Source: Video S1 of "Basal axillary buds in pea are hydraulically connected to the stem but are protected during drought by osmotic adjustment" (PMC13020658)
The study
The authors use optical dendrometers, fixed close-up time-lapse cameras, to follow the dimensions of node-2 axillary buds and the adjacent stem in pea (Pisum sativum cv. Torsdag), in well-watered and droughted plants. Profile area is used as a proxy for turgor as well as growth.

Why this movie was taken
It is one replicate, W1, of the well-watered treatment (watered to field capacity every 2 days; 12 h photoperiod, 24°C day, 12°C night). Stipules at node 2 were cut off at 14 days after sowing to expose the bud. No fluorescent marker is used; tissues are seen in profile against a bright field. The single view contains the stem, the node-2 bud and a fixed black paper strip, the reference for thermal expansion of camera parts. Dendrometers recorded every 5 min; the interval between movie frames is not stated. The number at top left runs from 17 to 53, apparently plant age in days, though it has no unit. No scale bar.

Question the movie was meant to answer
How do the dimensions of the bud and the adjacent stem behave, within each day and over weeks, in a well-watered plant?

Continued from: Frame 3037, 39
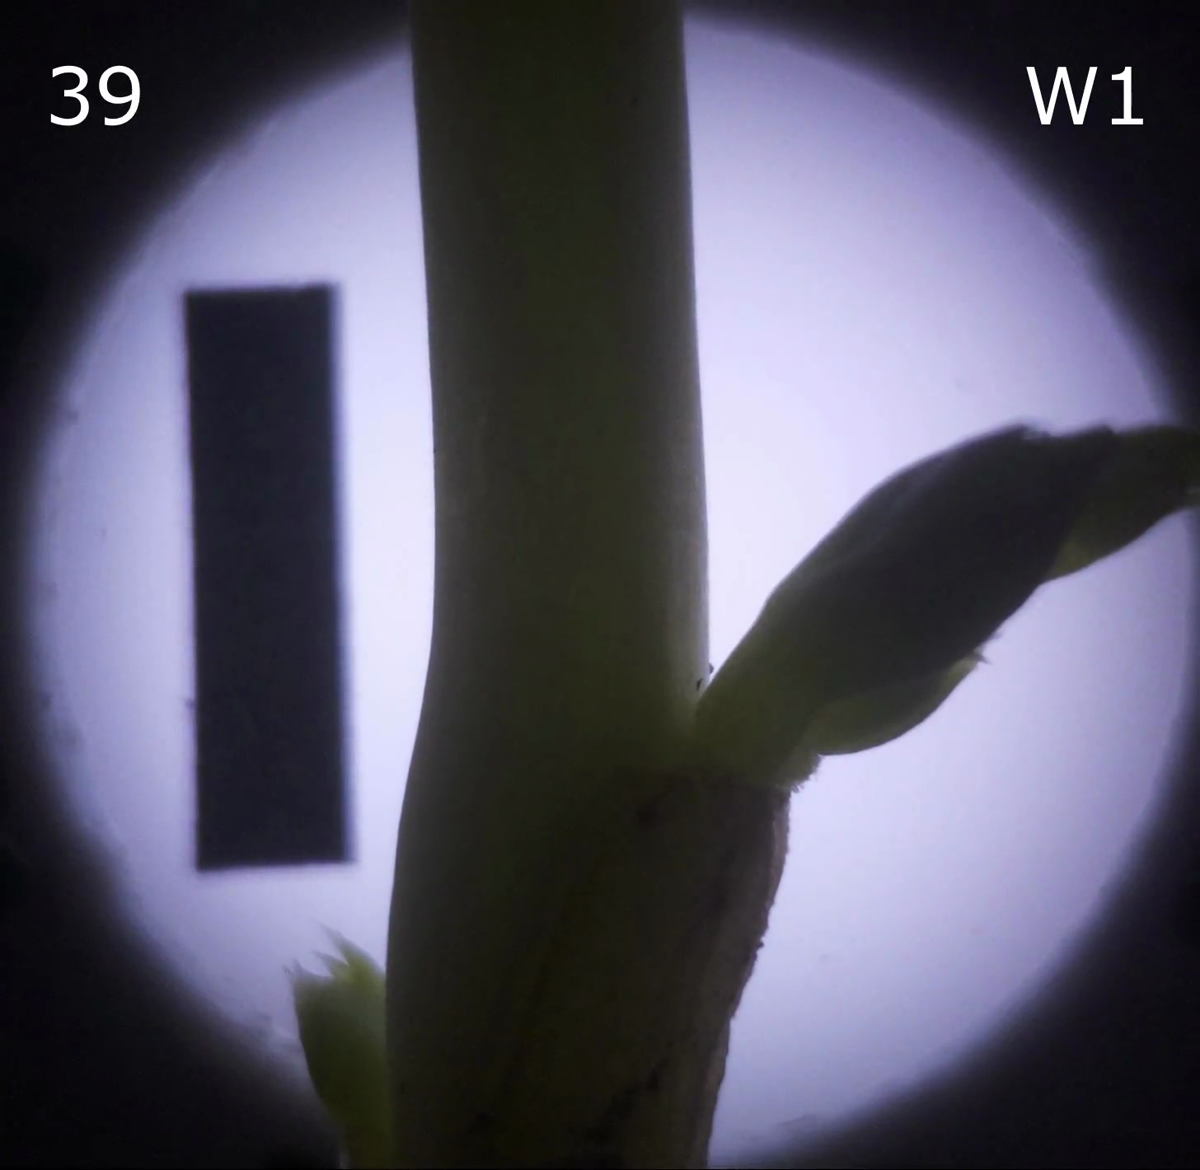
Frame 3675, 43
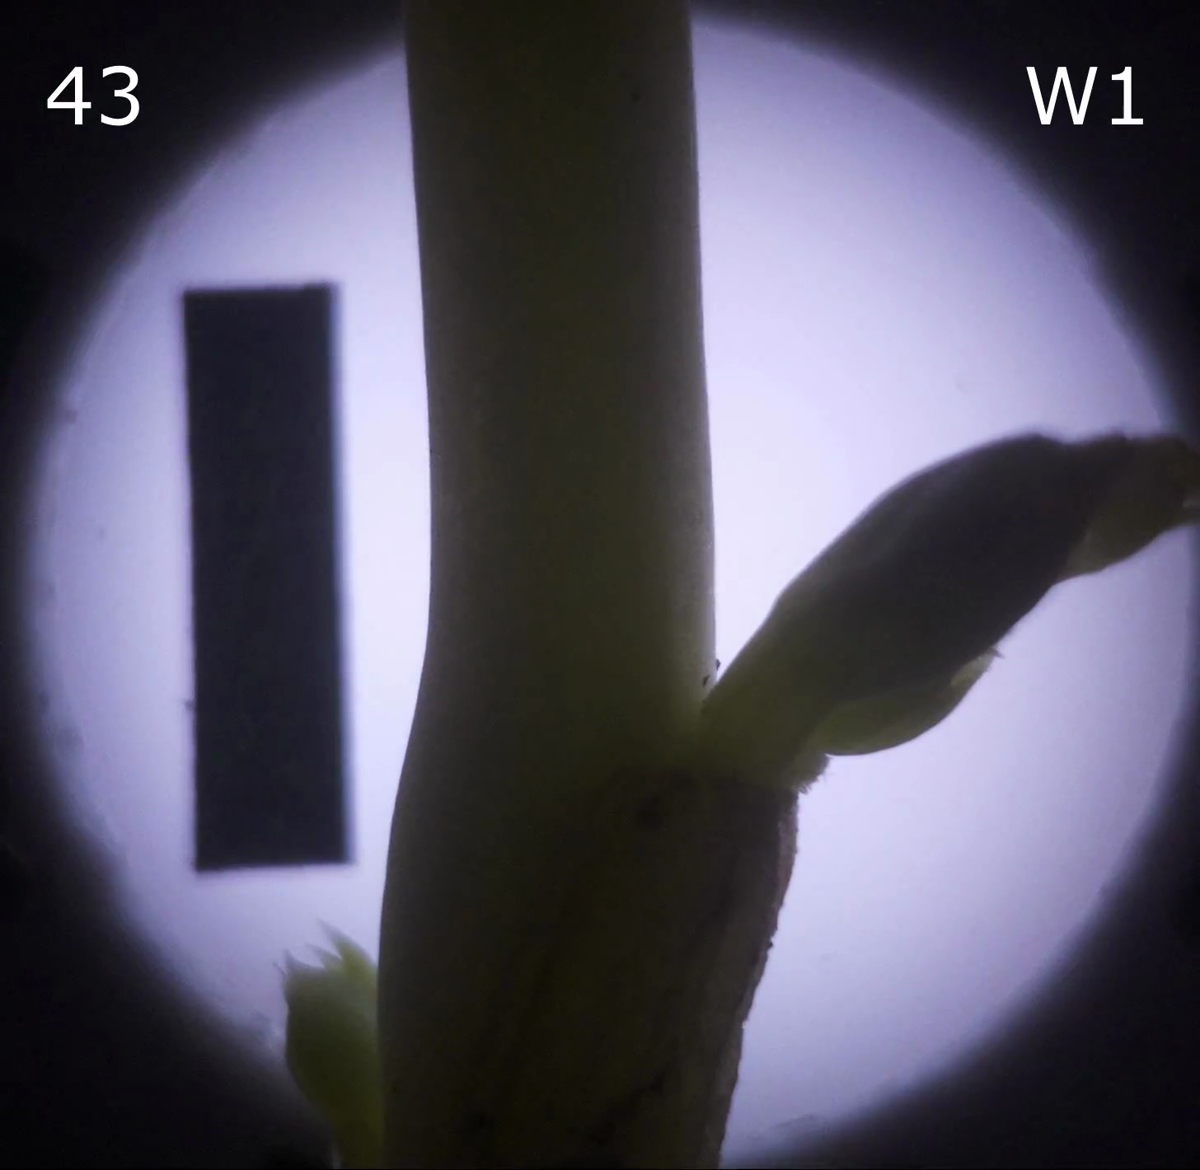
The node's growth now divides: the stem keeps thickening while the visible part of the bud almost stops. The stem widens about 4% between days 39 and 43, climbing gradually along its length without visible reversal, so radial growth remains more likely than refilling. Its surface expansion carries the bud outward, which accounts for most of the bud's displacement.

The bud's stalk, outer leaves and the small toothed structure keep nearly the same dimensions, and the lower-node shoot also shows little growth of its own. Their plump outlines give no sign of water shortage. With growth gone, a daily rhythm starts to stand out: from about day 41 the bud's visible profile rises and falls by about 1% a day, fullest around the turn of the clock day. Water moving in and out of the leaves would do this, though small leaf movements could add to it. Competition for sugar from other growing organs could slow the bud, though none is in view.

The younger leaf tissue advances little past the outer leaf margin. By day 43 its exposed end has darkened and browned and curves downward, perhaps through leaf movement, ageing or drying. That makes renewed slowing of the bud at least as plausible as growth hidden beyond the view, and this view cannot settle it.

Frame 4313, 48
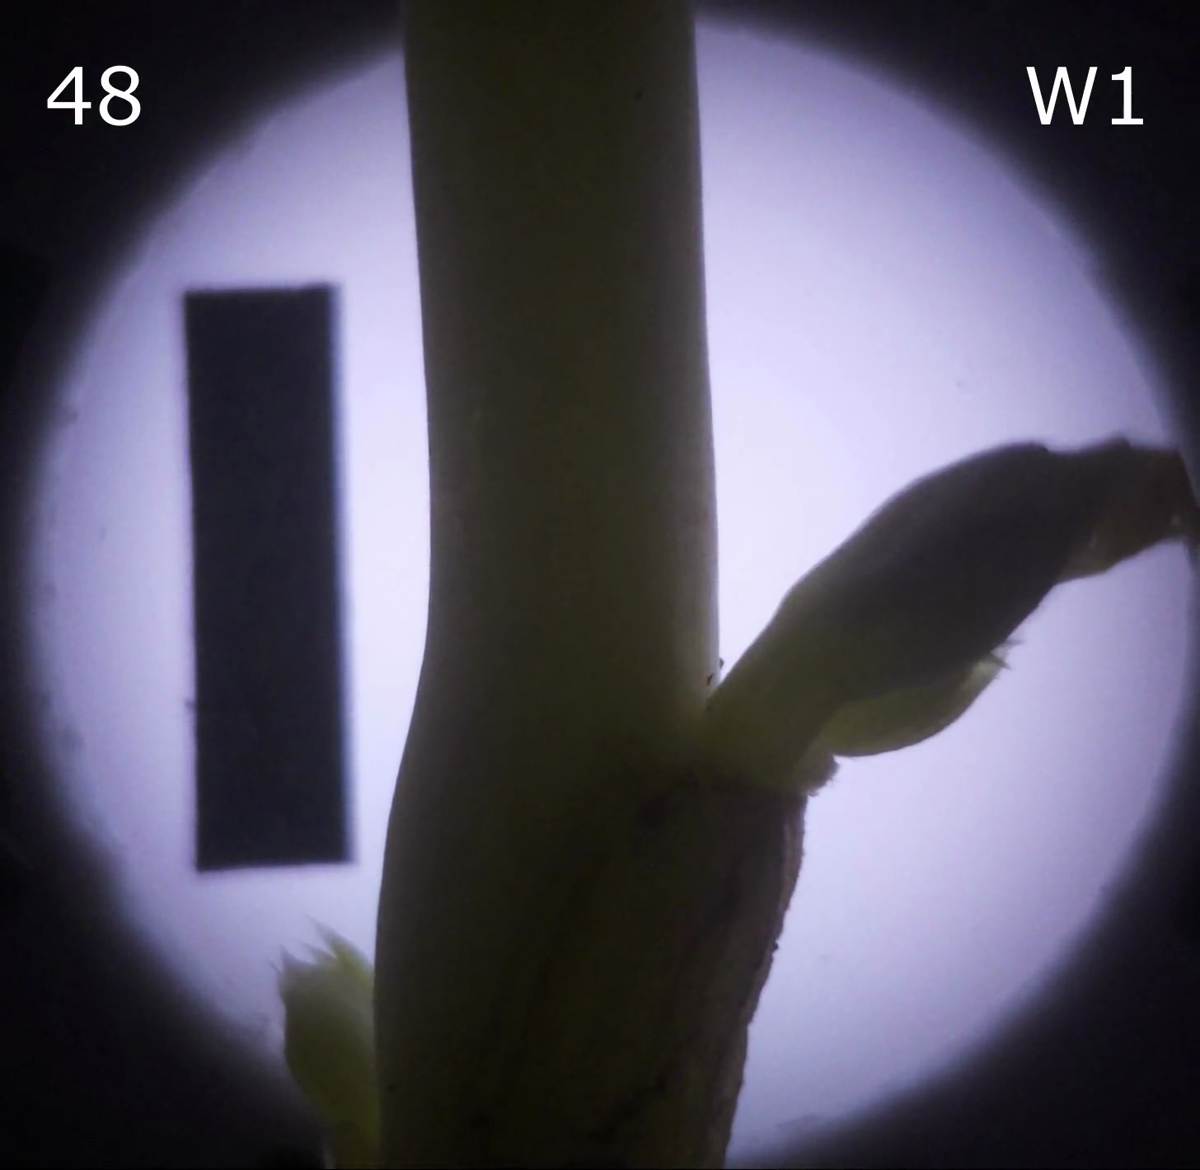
The bud's outgrowth has stalled and its outer part is now slowly shrinking, while the stem still thickens, though more slowly. The outer leaves lose about 4% of their thickness toward the tip, chiefly because their upper contour sinks and becomes uneven, so these tissues may be losing water or ageing. The younger leaf tissue beyond the outer margin stays dark and brown, and from about day 46 its end draws back into view. This argues against vigorous hidden extension of that tissue, although another part of the shoot could lie out of view.

On top of this decline the outer leaves swell and thin by about 2% every day. They swell abruptly late in each clock day, probably when the lights go off and transpiration falls, and thin again over the following hours. They therefore still exchange water with the plant. The basal stalk stays firm and does not thin, so the decline is local rather than a water shortage throughout the plant. Redirected sugar or ageing could contribute; neither is visible here.

The small toothed structure keeps its bulk as its teeth stand farther from the bud, perhaps partly because the bud is thinning. The lower-node shoot barely changes. The stem gains about 1.5%, several times its daily fluctuation and never given back, so slow radial growth probably continues.

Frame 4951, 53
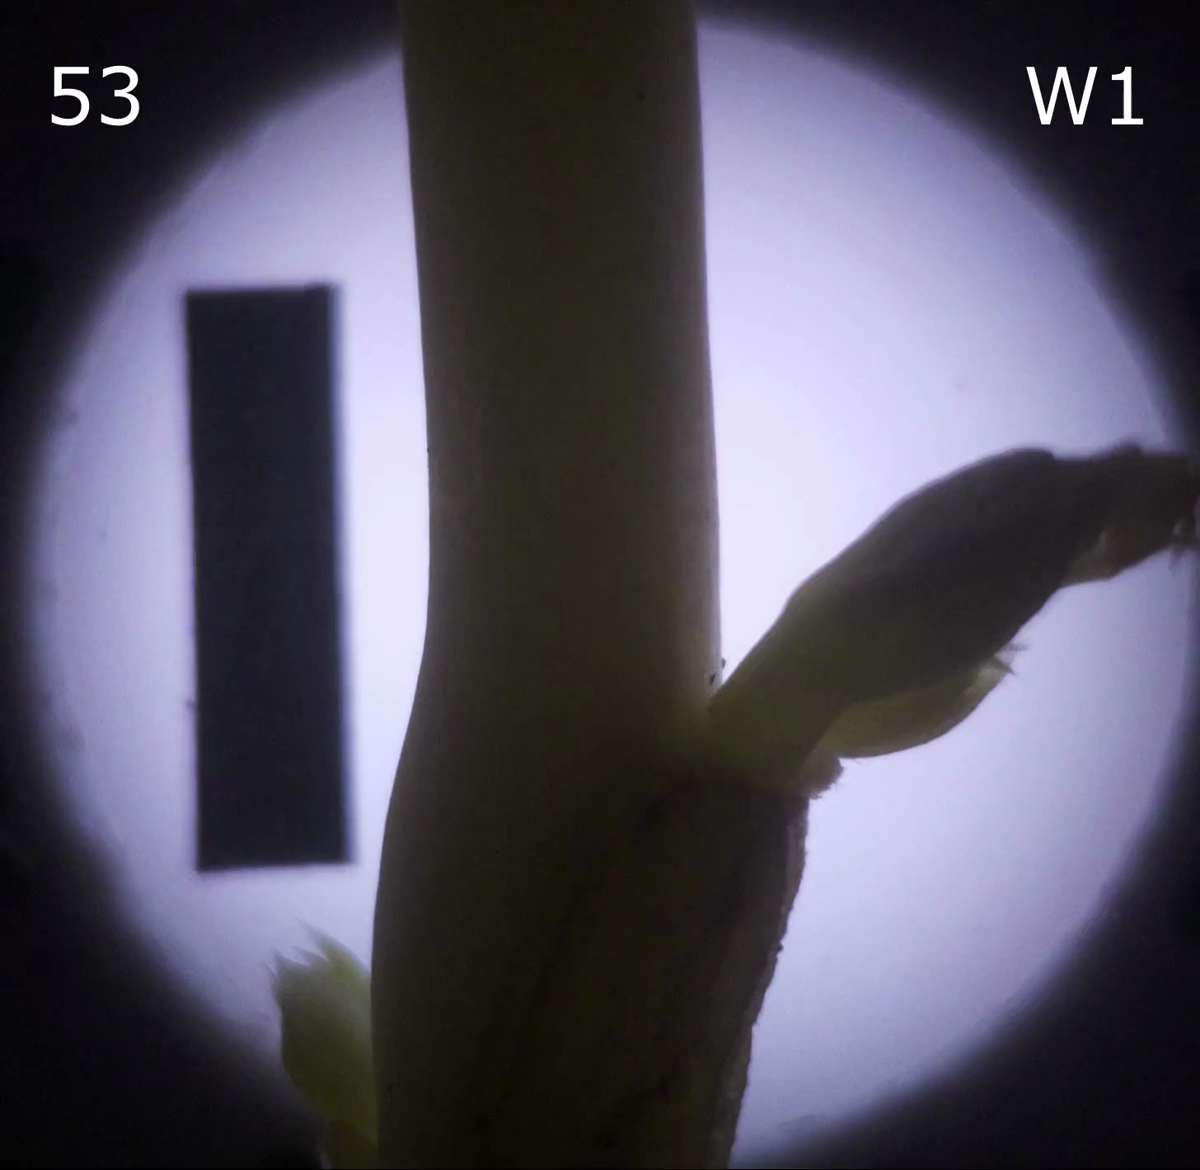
The node has come close to a standstill: the bud does not resume outgrowth, and stem thickening fades to about 1% over five days. That small gain accumulates without being given back, which fits radial growth slowing as the stem's tissues mature. The size of the lower-node shoot barely changes.

The bud's outer part keeps losing ground slowly. The outer leaves thin by roughly another 3% toward the tip as their upper contour sinks, and the visible profile shrinks by about 2%. The exposed younger tissue stays dark, becomes more ragged and edges slightly farther back, perhaps drying or ageing. The daily rhythm persists through this decline: the outer leaves still swell by about 2% late in each clock day and thin again, so even these tissues are not simply dry. The stalk and the toothed structure stay plump, so the deterioration remains local and the bud's base is probably still supplied with water.

Across the movie, the bud grew in bursts while the stem thickened more gradually. A shared water supply therefore did not impose a shared growth course, but hormones and sugar remain untested here.

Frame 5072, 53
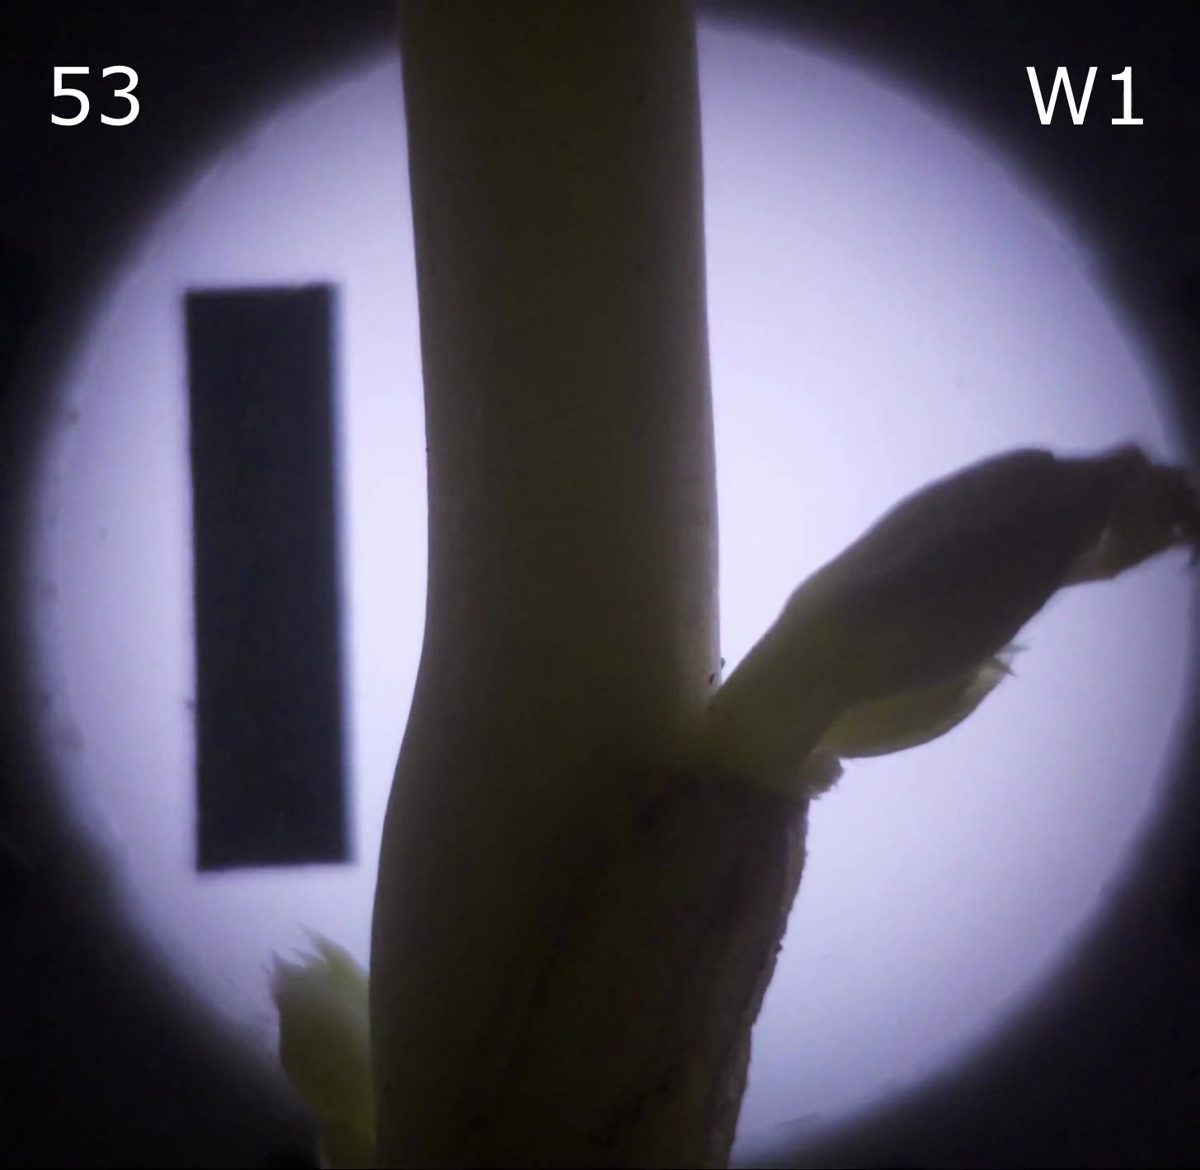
The last stretch covers most of day 53 and shows one day's water rhythm in a bud that no longer grows. The bud's visible profile shrinks by about 1.5% to a minimum a little past the middle of the clock day, then recovers most of that by the end, as its outer leaves thin and swell again. Loss of water to daytime transpiration, followed by refilling once the lights go off, would produce this, though small leaf movements could add to it. The leaf cells are still drawing water reversibly.

The stem scarcely takes part: its width rises by only about 0.2%, no more than its usual daily fluctuation. Both flanks of the stem move sideways together and part of the way back, a daily sway of the view that the fixed reference strip partly shares. The outward shift of the flank opposite the bud, with the lower-node shoot on it, is therefore not growth.

The stalk and the toothed structure remain plump, arguing against water shortage at the base, while the exposed younger tissue stays dark and ragged. Growth arrest despite a firm base and a working daily refill fits restraint by hormones, sugar supply or ageing of the plant, none of which is visible.

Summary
The stem and axillary bud of this pea node probably share a xylem water supply, yet each grows on its own schedule. Turgor stretches cells reversibly with water status and irreversibly where walls yield, while hormones and sugar, both invisible here, are known from other work to control bud release. The bud lengthened by about a fifth during day 17, then stayed nearly arrested with folded leaves until late on day 27. It grew out between days 28 and 30, fastest from the middle of day 29, pushed a younger leaf through its outer leaves on day 32, and extended past the field of view by day 35. Its visible part was essentially constant from about day 37. The exposed younger tissue browned by about day 43, partly drew back from about day 46 and became ragged, and the outer leaves thinned by some 7% from day 42 to day 53 while the stalk stayed plump. The stem widened by about a third overall, three-quarters of it between days 26 and 43, then nearly stopped. So large and lasting a gain is probably radial growth.

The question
Over weeks the answer is clear: the well-watered bud grew in bursts and then stalled, while the stem thickened more gradually. Compare days 17, 18 and 26 for the early burst and arrest, day 39 for the large outgrowth and wider stem, and days 48 and 53 for the near-standstill. The bud's full size is unknown from about day 35, when its tip left view.

Within each day the rhythm is small but measurable. The arrested bud swings by only about half a percent between days 18 and 27. From about day 41 its visible profile swings by 1–1.5% a day and its outer leaves by about 2% in thickness, swelling late in each clock day. The stem reverses by only 0.2–0.3%, close to the reference strip's own daily change, so its direction is not secure. Its growth is stepped: while thickening fast it widens mainly in one half of the clock day and pauses in the other. The growing half is probably the lit, warm one. The clock shows no hours, but brief dew appears on the stem at the same point of the clock day, as if warm air reached a cold stem, and stems of another plant under drought shrink from that point. By comparison, a stem in that droughted replicate (D1) swings by about 2% a day late in its drought and refills by roughly a fifth within a day of rewatering. The weak stem rhythm here therefore reflects a well-supplied plant.

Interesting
1. The lower-node shoot, probably the node-1 bud, enlarged on the same days as the node-2 bud, including the day-17 burst, and stalled with it. A second well-watered plant (W2) also grew on day 17 and surged on days 29–30, 32–33 and 34. Growth in step between nodes suggests a plant-wide signal such as apical dominance or sugar supply. Growth in step between plants suggests a shared cue as well, perhaps the two-day watering, the chamber or plant age. Confidence is moderate for one plant-wide signal and low for the cue. Staggered watering, decapitation, applied auxin or sugar assays would test it.

2. The bud's younger outer tissue browned and the outer leaves thinned while the stalk stayed firm and the daily swelling continued. This could mean local ageing, drying or poor vascular connection rather than whole-plant water shortage. I am fairly sure of the change, unsure of the cause. Dye tracing through the xylem, sections and viability staining would separate these, and a wider view would show whether a living apex remains.

3. A small knob stands out below the toothed structure by days 48–53, where only a ragged edge was visible at day 39; W2 shows a similar pale knob. It might be an accessory bud, or scar tissue carried outward by stem thickening. Confidence is low. Dissection or sectioning for a meristem would decide.

